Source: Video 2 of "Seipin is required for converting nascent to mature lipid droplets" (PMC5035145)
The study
The authors ask what seipin, an endoplasmic reticulum (ER) protein, does in lipid droplet formation, using Drosophila and human cells with and without it.

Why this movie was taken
It shows the use of the probe cherry-LiveDrop, the membrane hairpin domain of the enzyme GPAT4 fused to mCherry, made to report neutral lipid collections as droplets form. A control Drosophila S2 cell expressing it was filmed whole by lattice light-sheet microscopy; the methods give 1 mM oleic acid to induce droplets, imaging started 2-10 min later, one volume about every 4 s, 200 nm steps, about 50 x 50 x 20 µm. Images are deconvolved. The opening and closing sections (cyan) scan through slices of the cell; the middle section (yellow) is the 3-D reconstruction. Colours mark the display section, not different markers. A box outlines the volume; a bar labelled "Stack" has a small counter, whose meaning (slice or time point) is not stated. No clock or scale bar is visible in the first and last frames.

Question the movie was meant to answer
How is LiveDrop signal distributed through the cell volume, and does it change after oleic acid?

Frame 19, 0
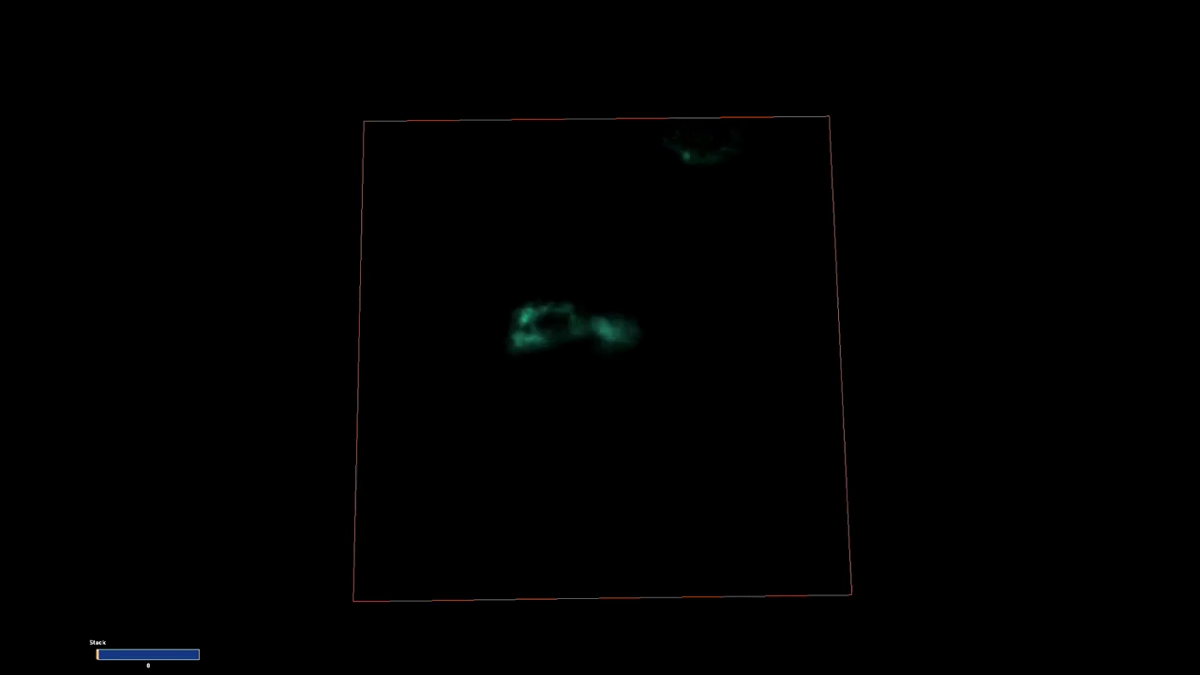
The endoplasmic reticulum (ER) of a Drosophila S2 cell is the system here, at the stage when it begins packing fat into lipid droplets. Fed oleic acid, cells activate it to oleoyl-CoA, and ER enzymes build it into triglyceride. From other work, this neutral lipid gathers between the two leaflets of the ER membrane, forms a lens and buds toward the cytosol as a droplet wrapped in a single phospholipid layer. Seipin sits at ER-droplet junctions. LiveDrop's hairpin, which dips into the membrane without crossing it, can occupy either the ER bilayer or a droplet's monolayer, so the probe should diffuse through the ER and concentrate where neutral lipid collects. The experiment asks whether such spots appear across this seipin-containing cell after oleate.

In this single optical slice, LiveDrop fills irregular, connected patches around a dark area, fitting probe spread through ER, with brighter zones but few discrete puncta. The dark area excludes the probe and may be a vacuole, part of the nucleus or a gap between cell extensions. A neighbouring cell, cut by the volume's edge, holds one compact bright spot, possibly a droplet or simply dense ER. Oleate was probably already present, so this may not be a resting baseline, and one slice cannot show the whole cell's state.

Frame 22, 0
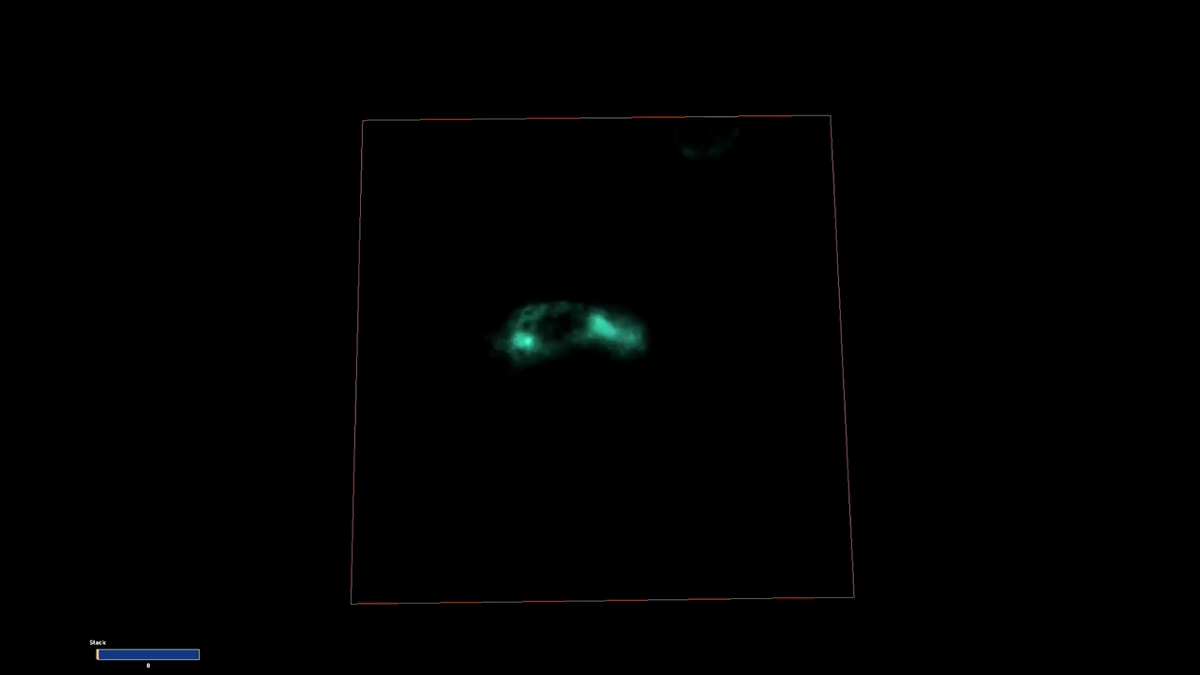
The ER is seen here at a different depth of the cell, probably at the same time point: the slice has changed while the counter stays at 0, so it more likely counts time points than slices. The differences are therefore best read as architecture, not a response to oleate.

At this level LiveDrop marks a broader, continuous ER with two dense regions, one compact and one extended, at opposite ends of a probe-poor interior. Either could be stacked ER sheets, which put more membrane in the slice, or a cluster of early droplets too close together to resolve; brightness alone cannot separate them. The thinner ER between them looks like a mesh with small dark gaps, probably cytosol or organelles such as mitochondria. Droplet cores would also exclude this membrane probe, but no clear isolated rings stand out.

The neighbour's compact spot has largely faded, so it is confined in depth, which suits a droplet or a local ER patch.

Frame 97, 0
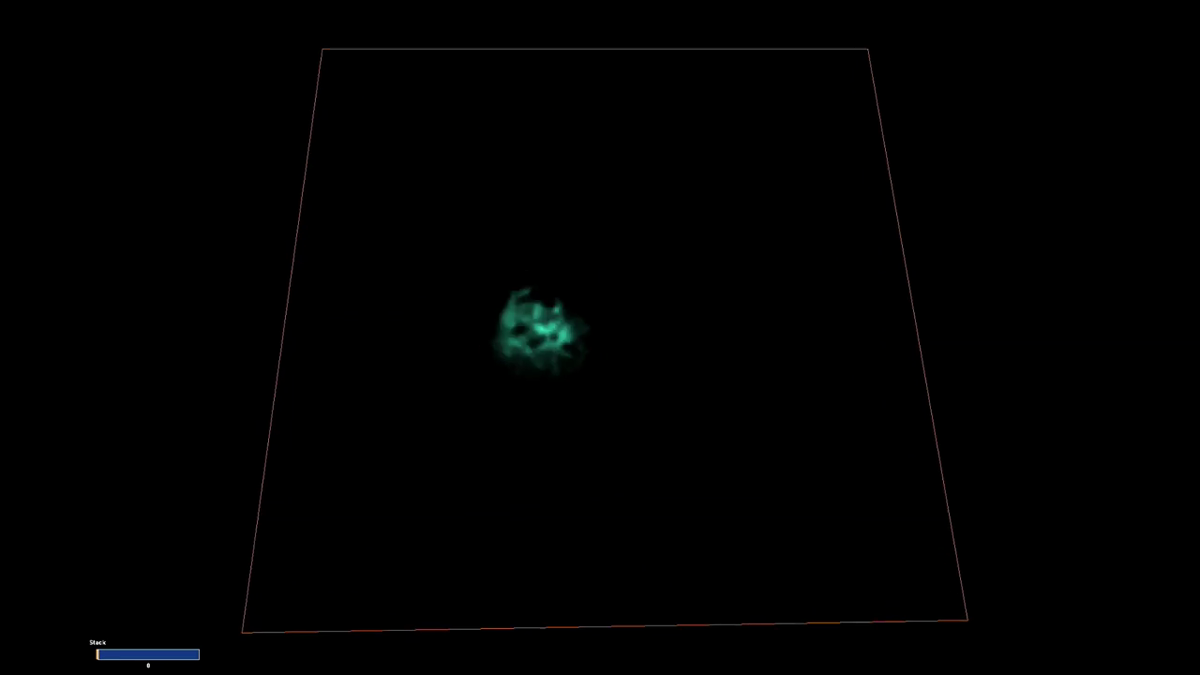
The ER is revealed through the whole depth of the cell, still at counter 0, so this is a tour of its architecture rather than growth or an oleate response. Mid-cell, LiveDrop outlines a large, probe-free nucleus: the nuclear envelope is continuous with the ER, so a hairpin probe can diffuse into it. Membrane strands link this rim to peripheral ER, around other dark compartments that are probably vacuoles.

The strongest signal lies in several compact bodies beneath the cell surface, a patch against the nucleus and, deeper, a bar-like mass. They look filled, whereas a large droplet should show a probe-rich rim around a dark core; stacked ER or unresolved small droplets therefore fit better, though display saturation could hide cores.

The scan now reaches the opposite cap, where the ER is an open mesh. The earlier dark area lay near the first cap, so it was probably not the nucleus.

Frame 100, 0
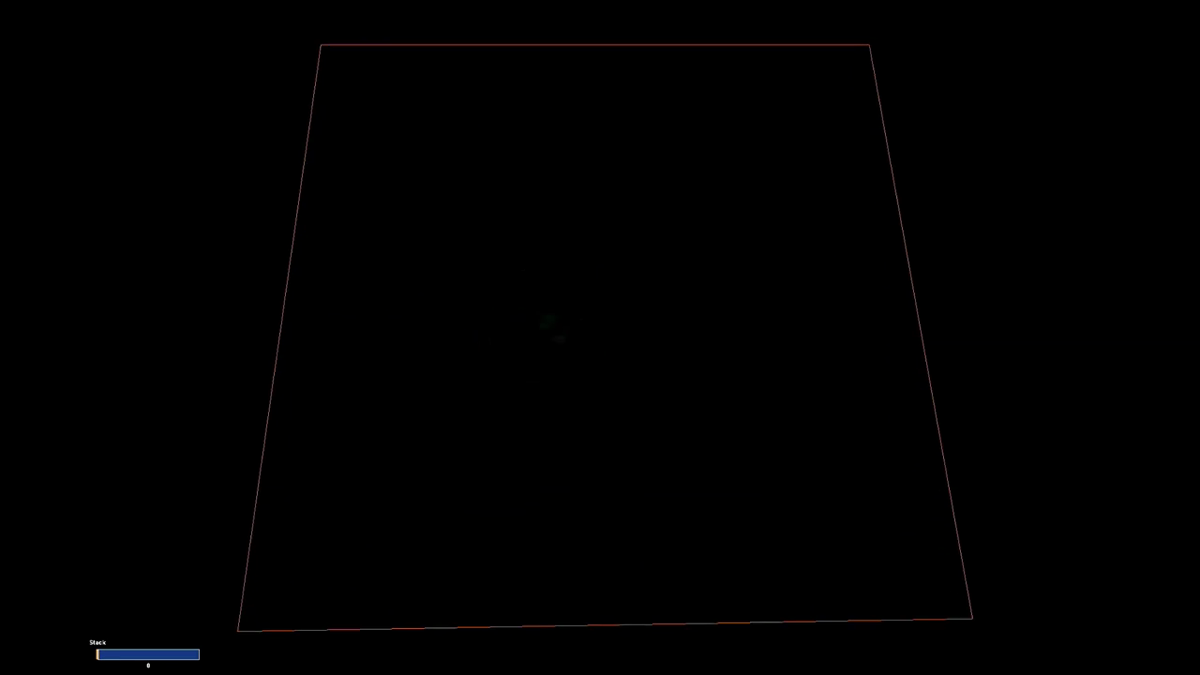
The ER has not lost its probe. The slice has almost certainly passed beyond the cell's cap, where there is no membrane left to hold LiveDrop. The counter is still 0 and the volume outline has not dimmed along with the cell, so this looks like the edge of the cell rather than bleaching or an oleate response. Two faint traces remain within the area the mesh occupied. They may be the last ER under the plasma membrane or residual blur, and they are too weak to be called droplets.

The full scan therefore gives a starting map for this cell: LiveDrop spread through connected ER and around the nucleus, with a few dense bodies and few clear isolated puncta. If neutral lipid then accumulates, new puncta should appear and persist at fixed depths as the counter advances, while dense ER sheets should mostly keep or reshape their outline. Nothing so far tests that, because every slice appears to come from one time point.

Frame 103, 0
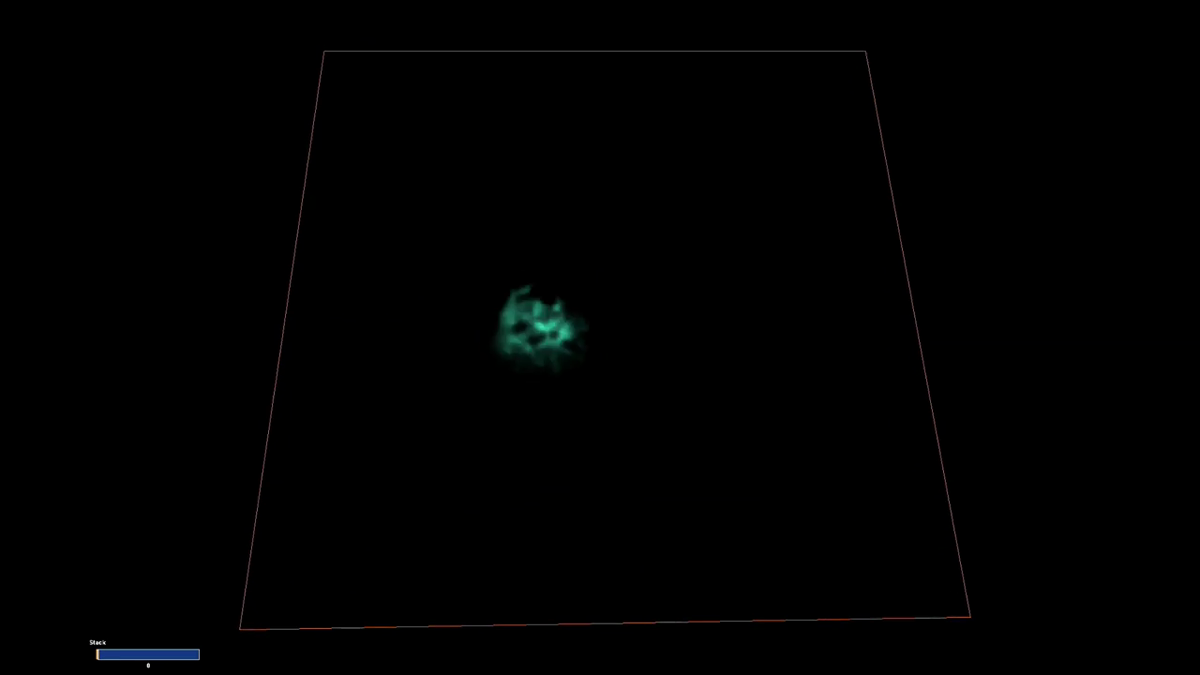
The ER has not regrown its network. The view has most likely moved back from beyond the cell into the same cap, because a LiveDrop mesh returns where only faint traces remained while the counter stays at 0. This supports reading the earlier loss as the cell's edge rather than bleaching or a response to oleate.

Near this surface, the ER forms joined strands and small patches around several probe-free gaps, with thin, frayed strands at its margin. If the volume is about 50 µm wide, the larger gaps are roughly 1 µm across, a size that would suit vacuoles, mitochondria or pockets of cytosol. The brightest membrane encircles one small gap, as a droplet's probe-rich monolayer would around its lipid core. However, that ring shares its walls with the neighbouring mesh, so an ordinary ER loop is the simpler reading. Following it through depth and time could separate the two.

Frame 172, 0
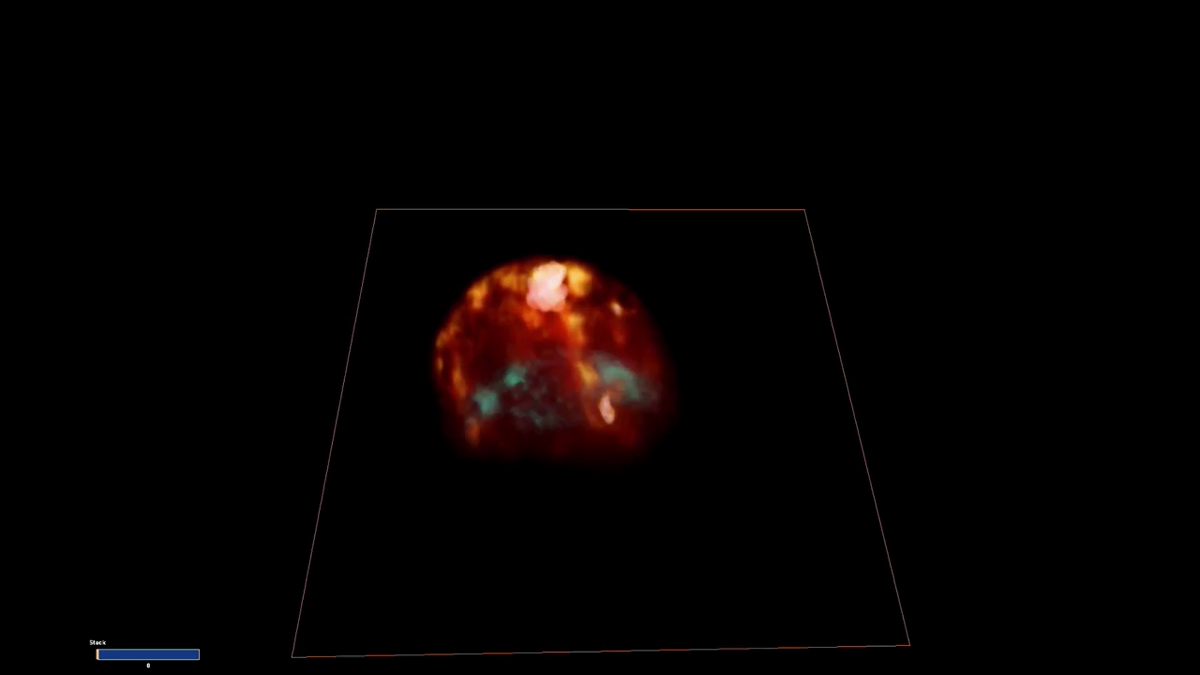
The ER is now shown as one connected three-dimensional system. The counter is still 0, so the cell has not grown or gained probe: the sweep back through it leaves a reconstruction behind the moving slice.

In depth, LiveDrop forms an uneven shell beneath the cell surface, enclosing the large round nucleus. Beside the nucleus lies a second probe-poor compartment, probably a vacuole, and the bar-like mass becomes a column of membrane squeezed between the two. The faint signal across the nucleus in the finished view is probably envelope and ER in front of or behind it.

The densest body is a lobed mass at the cell edge with a smoother patch against it, and a smaller, elongated body lies on the far side. If the volume is about 50 µm wide, the large mass spans several micrometres, too big for one newly formed droplet. A companion recording of what appears to be the same cell resolves the mass, at its first time point, into packed rounded rims with darker centres. A cluster of droplets already present, lying against dense ER, is therefore the better reading, although lobed membrane is not excluded.

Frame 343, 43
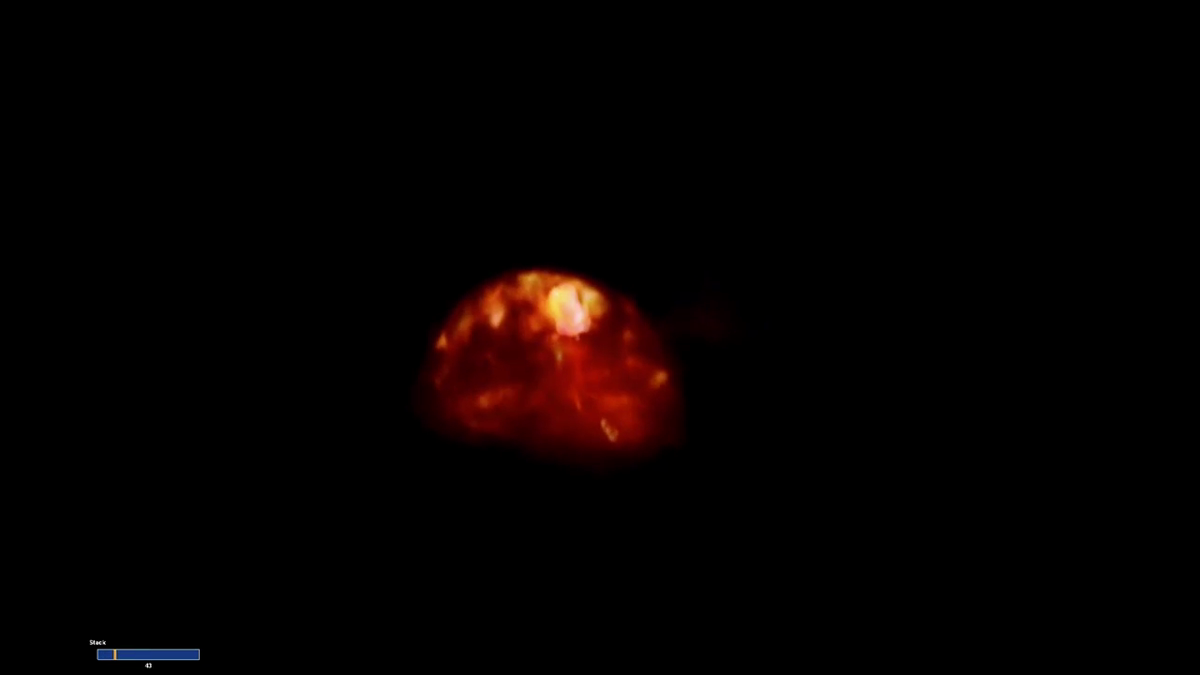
The cell is beginning to show fine LiveDrop spots beside its dense body, in the first stretch where time clearly advances. The counter reaches 43 about one-sixth of the way along its bar, implying roughly 250 steps, more than the 100 or so slices in a volume, so it counts time points. At 4-5 s per volume this is about 3 to 3.5 min into imaging; a companion recording of what appears to be the same cell runs at 5 s.

The large body persists, but less of it reaches peak LiveDrop signal. The smaller body on the far side stays compact for most of the interval, then within a few volumes opens into a bent, dimmer trace with dark gaps, while diffuse ER signal remains strong. Uniform bleaching fits poorly. A changing viewing angle is the likeliest cause, since a cluster of hollow objects would alter its outline this way as it turns, and the cell outline changes too.

Fine spots appear below the large body near the end. The companion recording shows one and then two round spots in the same place by this stage, so they are reasonable early droplet candidates, though too few to show a general response to oleate.

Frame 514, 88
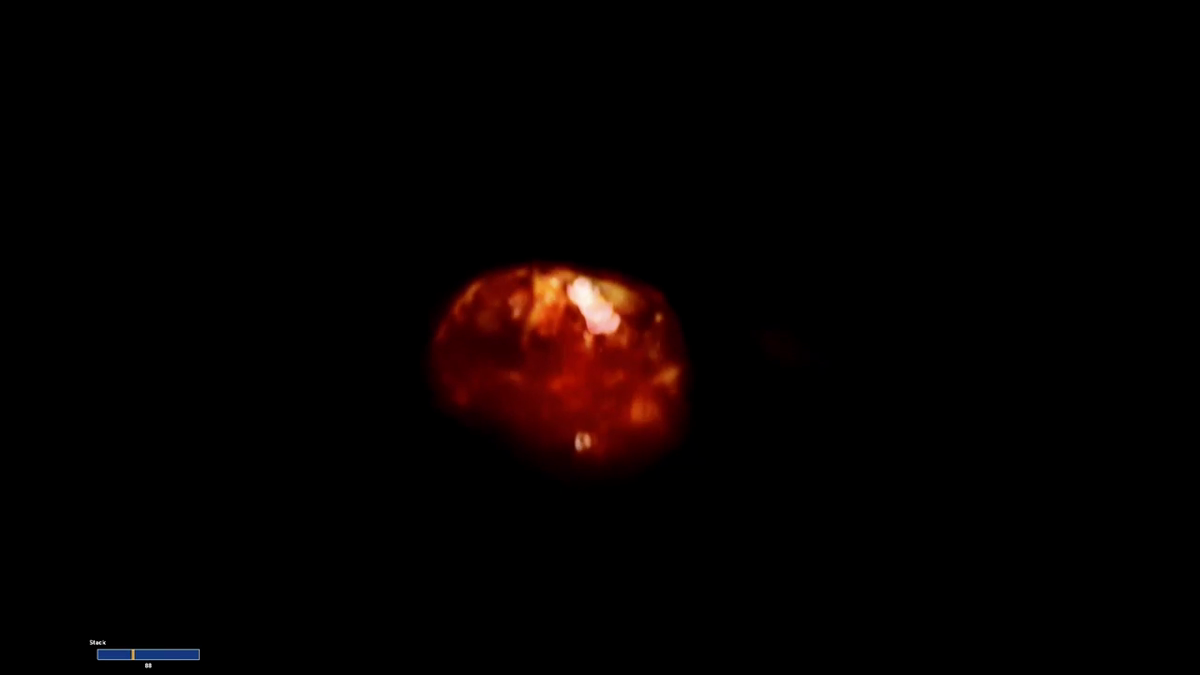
The cell carries a few fine LiveDrop spots but has not filled with new droplets. If the counter marks volumes, this interval lasts about 3 to 4 min. The large body lengthens from a rounded mass into a lobed rod and more of it reaches peak LiveDrop signal. This is probably its long side coming into view, because the cell outline changes at the same time. An ER strand beside it brightens and then broadens into a patch, which looks more like membrane moving or reshaping than a droplet.

The smaller body on the far side, present since counter 0, goes from a thin, bent trace to a compact bright spot and ends as two lobes around a darker gap. It stays in one place throughout, so it is the same object seen from a new angle and not a newly formed droplet. A pair of hollow droplets, or one ring-like one, would fit, but so would folded ER.

Fine spots persist beneath the large body, and others appear along a thin strand at the nearer cell edge. The late patches at that edge are broader and more ER-like. A general oleate response is still not evident.

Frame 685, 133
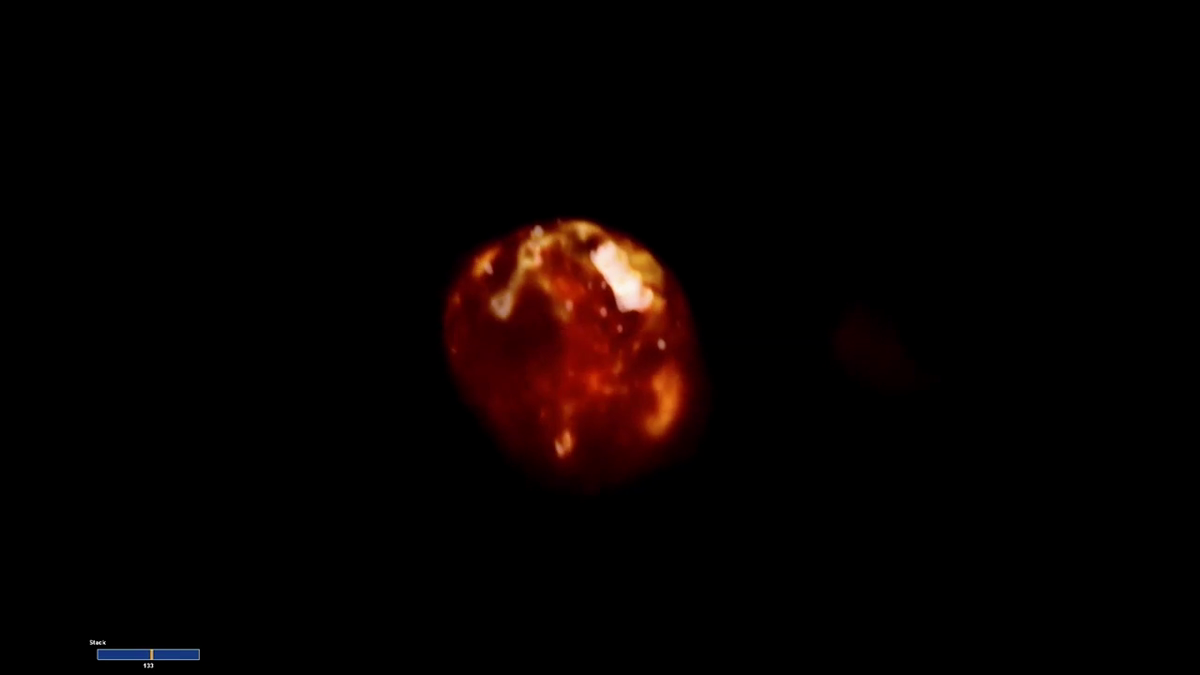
The ER now shows its clearest sign so far of packing neutral lipid into droplets. Small, round LiveDrop spots appear in the thinner ER beside the large dense body: a few at first, then about five by the end, with others near the ER strand and the cell margin. In number and isolation they fit early droplets better than anything before. Triglyceride collecting in the membrane would favour the probe's hairpin and draw it from the surrounding ER. At 4-5 s per volume, this is roughly 9 to 11 min into imaging. The view turns and may reveal some of them, but a companion recording of what appears to be the same cell, from a fixed view through one-third of its depth, shows spots rising too, so a real gain is likely.

The ER beside the probe-poor compartment also resolves gradually into a branched strand with a swollen tip, which looks more like reshaped membrane than a droplet. The large body persists and sheds no visible fragments, so it is not evidently the spots' source. The paired body at the opposite margin also persists, but dims and opens around a darker gap, as a hollow object would when seen from a new angle.

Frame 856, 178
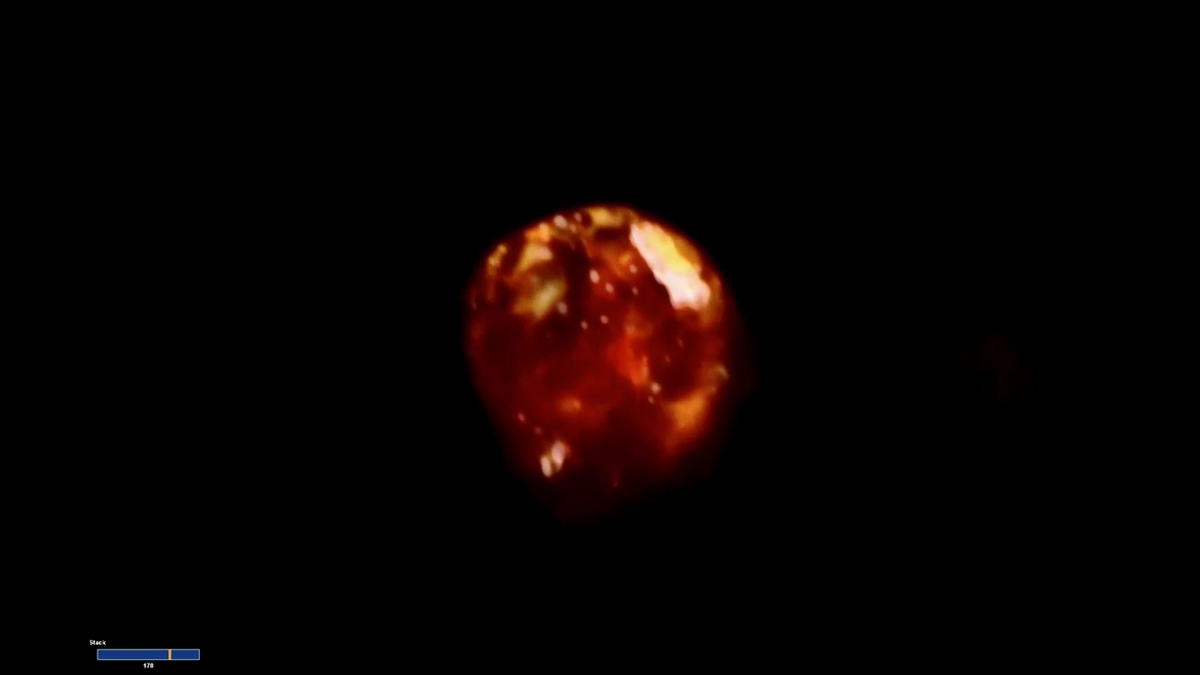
The ER appears to be collecting neutral lipid at more sites, since small, round LiveDrop spots are no longer confined to the area near the large body. Midway through the interval a group lies toward the cell edge and two appear in the opposite half. By the end, spots are also scattered through the cell centre and along the nearby margin, roughly fifteen or more in all. At 4-5 s per volume, this is near 12 to 15 min into imaging. Their typical width does not rise, though they become somewhat brighter, so each site may be gaining probe while staying near the resolution limit. The cell and its neighbour still shift, so turning may expose some spots.

The paired body at the far margin brightens again into two distinct lobes, so its earlier dimming did not mean that it was being lost. The large body stays dense and its edge becomes scalloped as its side turns into view, which suits a cluster of older droplets better than smooth stacked sheets. The branched strand broadens into a patch, and peripheral ER becomes a curved band beside a probe-poor compartment, suggesting continued membrane remodelling.

